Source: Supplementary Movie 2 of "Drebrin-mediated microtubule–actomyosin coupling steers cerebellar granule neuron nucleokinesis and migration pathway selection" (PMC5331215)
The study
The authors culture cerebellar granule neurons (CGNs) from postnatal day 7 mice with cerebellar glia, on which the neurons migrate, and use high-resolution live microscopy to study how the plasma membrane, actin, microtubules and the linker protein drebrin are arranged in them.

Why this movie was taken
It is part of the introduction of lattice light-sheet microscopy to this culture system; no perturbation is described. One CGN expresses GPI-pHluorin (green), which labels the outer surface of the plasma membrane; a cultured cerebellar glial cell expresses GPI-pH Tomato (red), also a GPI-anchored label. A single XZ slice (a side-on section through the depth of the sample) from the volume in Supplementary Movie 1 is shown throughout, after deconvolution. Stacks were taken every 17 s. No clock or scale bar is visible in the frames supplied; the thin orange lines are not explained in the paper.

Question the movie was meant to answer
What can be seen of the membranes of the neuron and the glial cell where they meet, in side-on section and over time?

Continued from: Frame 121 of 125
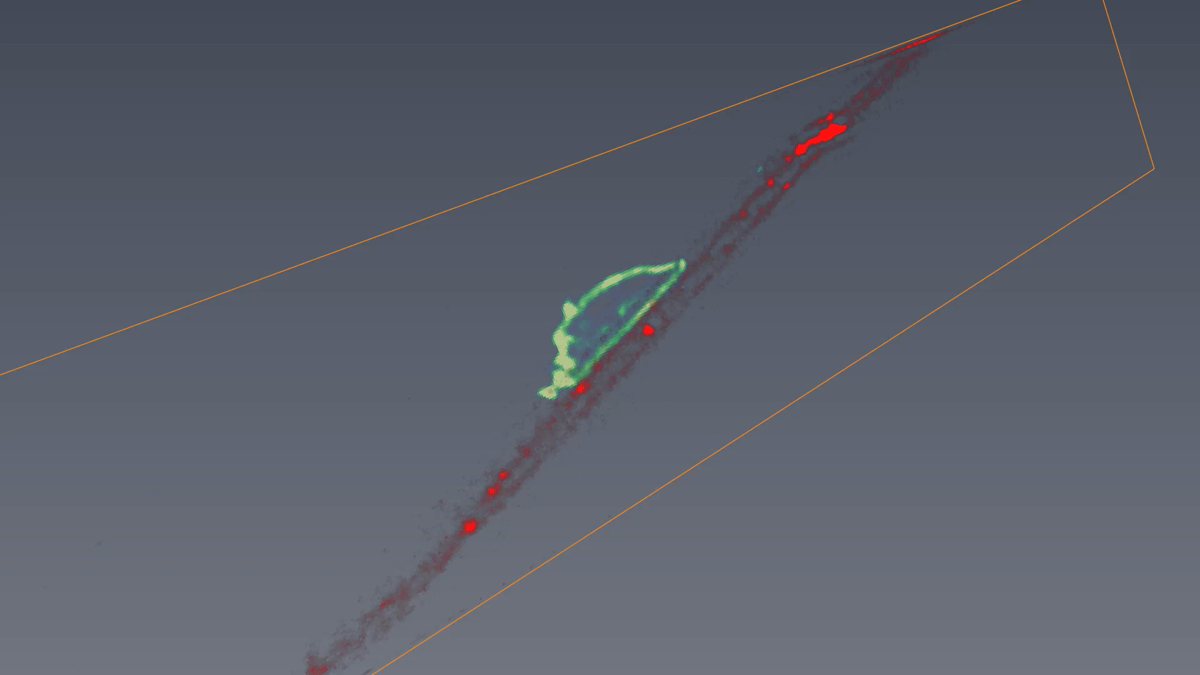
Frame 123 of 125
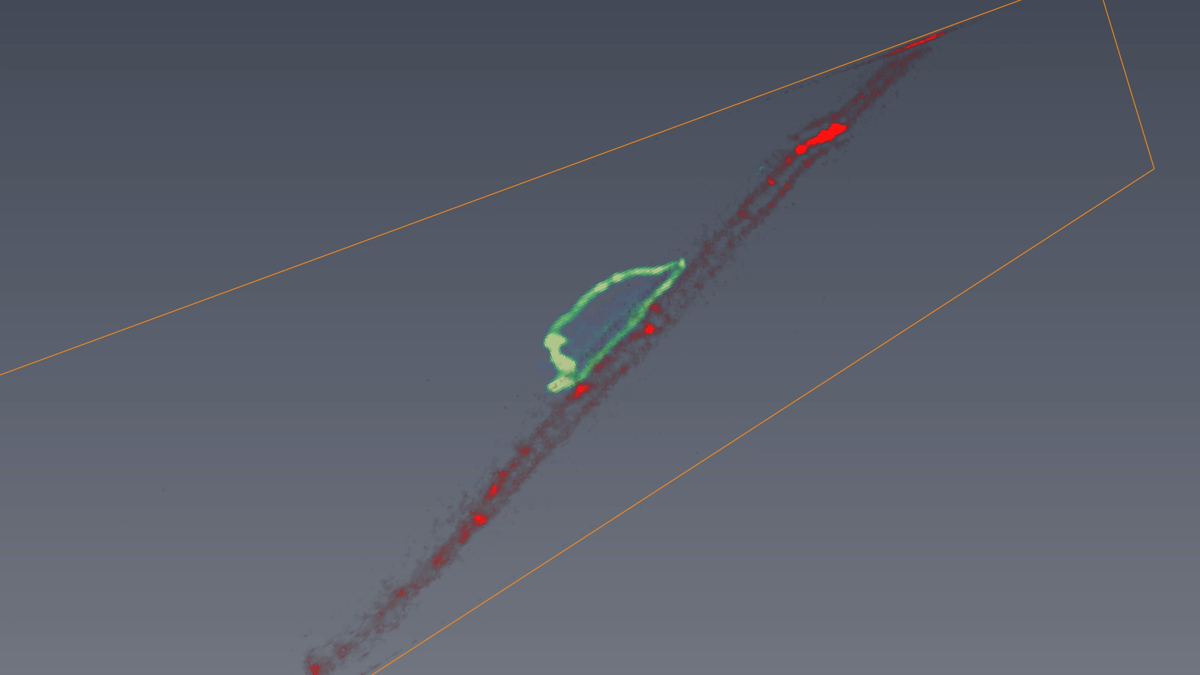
The neuron is shortening its foot in this slice and smoothing its upper shoulder, so this latest protrusion has not widened the contact. Within about 17 s, the pointed foot shrinks into a blunt stub. Above it, the beaded wall gathers into one thick GPI-pHluorin-rich band that bulges outward at its top and curves in toward the foot. The upper knob disappears, leaving the free membrane as an even slope down to that bulge. Local cortical contraction with membrane redistribution probably explains this, though the upper fold could have slid down the wall or left the slice. The 3D rendering still shows a filopodium reaching over the glia from what appears to be this flank, so the foot here may be a piece of its base moving out of plane rather than a failed advance.

The internal patches fade together, which suits mobile endocytic membrane or grazed folds leaving the section. The wedge tip holds and the contact side stays closely apposed, though slightly wavier.

In the glial cell, the GPI-pH Tomato spot beneath the blunt corner persists as the foot shrinks, further weakening any link between them. A small spot appears nearer the wedge, while distant patches also change.

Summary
The neuron rests on a thin glial cell, attached along one flattened side, and remodels its surface mainly at one flank while the contact stays in place. The file holds only 25 different images, each repeated; at 17 s per stack, and if no stack was left out, the movie covers about 7 minutes. The 3D rendering of the same cell pair (Supplementary Movie 1) indicates that the slice cuts the spindle-shaped soma crosswise, so the blunt end and wedge are its two sides, not its front and rear.

GPI-pHluorin-rich membrane at the blunt flank repeatedly forms knobs, loops and short processes, most changing within one or two stacks (17-34 s). A loop comes and goes in the first half minute, a foot lies beside the glia at about 2 min, a process points away from it at 3.7 min, another protrusion sits just above the glial corner at 5.1 min, and a short stub remains at 6.8 min. Actin-driven ruffling, filopodia and cortical contraction probably power this, but neither actin nor myosin is labelled, and folds sliding through the slice could look similar. The wedge tip and most of the contact stay in place, while the glial corner shifts by up to about a tenth of the section's width as the foot extends and retracts. GPI-pH Tomato spots come and go in the glia with no consistent link to the neuron, though one beneath it lasts from frame 71 to the end, nearly 3 min.

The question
The movie answers this partly. It clearly shows the neuron's contact membrane following the near glial surface with no visible gap along most of its length, and this fit lasts throughout (frames 1, 35, 66, 92, 123). The distance between the two membrane lines stays nearly constant. Both drift slightly toward the neuron's free side together, by about 1-3% of the section's width, while glia beyond the wedge does not, so the surfaces appear to move as a unit. Overlap of the two labels could tighten this match somewhat. The free side and especially the blunt flank change repeatedly, while the contact side stays comparatively smooth. The two glial faces remain separately visible in places, and the glia shows no obvious lasting indentation beneath the neuron.

One slice cannot show the whole contact, and light microscopy cannot establish molecular contact or adhesion strength. The rendering shows both tips of the soma reaching past the edges of the glial sheet, where there is no labelled glia to hold. A crosswise slice cannot test movement along the long axis. The rendering shows no obvious displacement either, so the contact during a migration step is not shown.

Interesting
First, folding is concentrated at the blunt flank (frames 35, 66, 92, 123). This could mark local cortical activity or a membrane reserve on one side. I am confident of the asymmetry in this slice, but not for the whole cell, because the rendering shows filopodia on both flanks. Imaging an actin reporter in the full volume, then inhibiting Arp2/3 or myosin II, would test the cause.

Second, a tiny GPI-pHluorin spot hangs just above the glia beyond the wedge in every stack, shifting by less than about 7% of the section's width. It is probably the long filopodium that leaves what appears to be this flank in the rendering, cut across where it crosses the slice; my confidence is moderate. It would then be far steadier than the folds opposite. Tracing it through neighbouring slices would show whether it joins the soma.

Third, a bright GPI-pH Tomato patch persists far beyond the wedge and is larger after the first stacks, whereas smaller spots come and go. In the rendering its likely counterpart is a cluster of bright bodies in the glial cell, which suits a group of membrane compartments better than a single fold. I am confident that it persists, but not what it is. Volume tracking with Golgi and endosome markers, or correlative electron microscopy, could identify it.

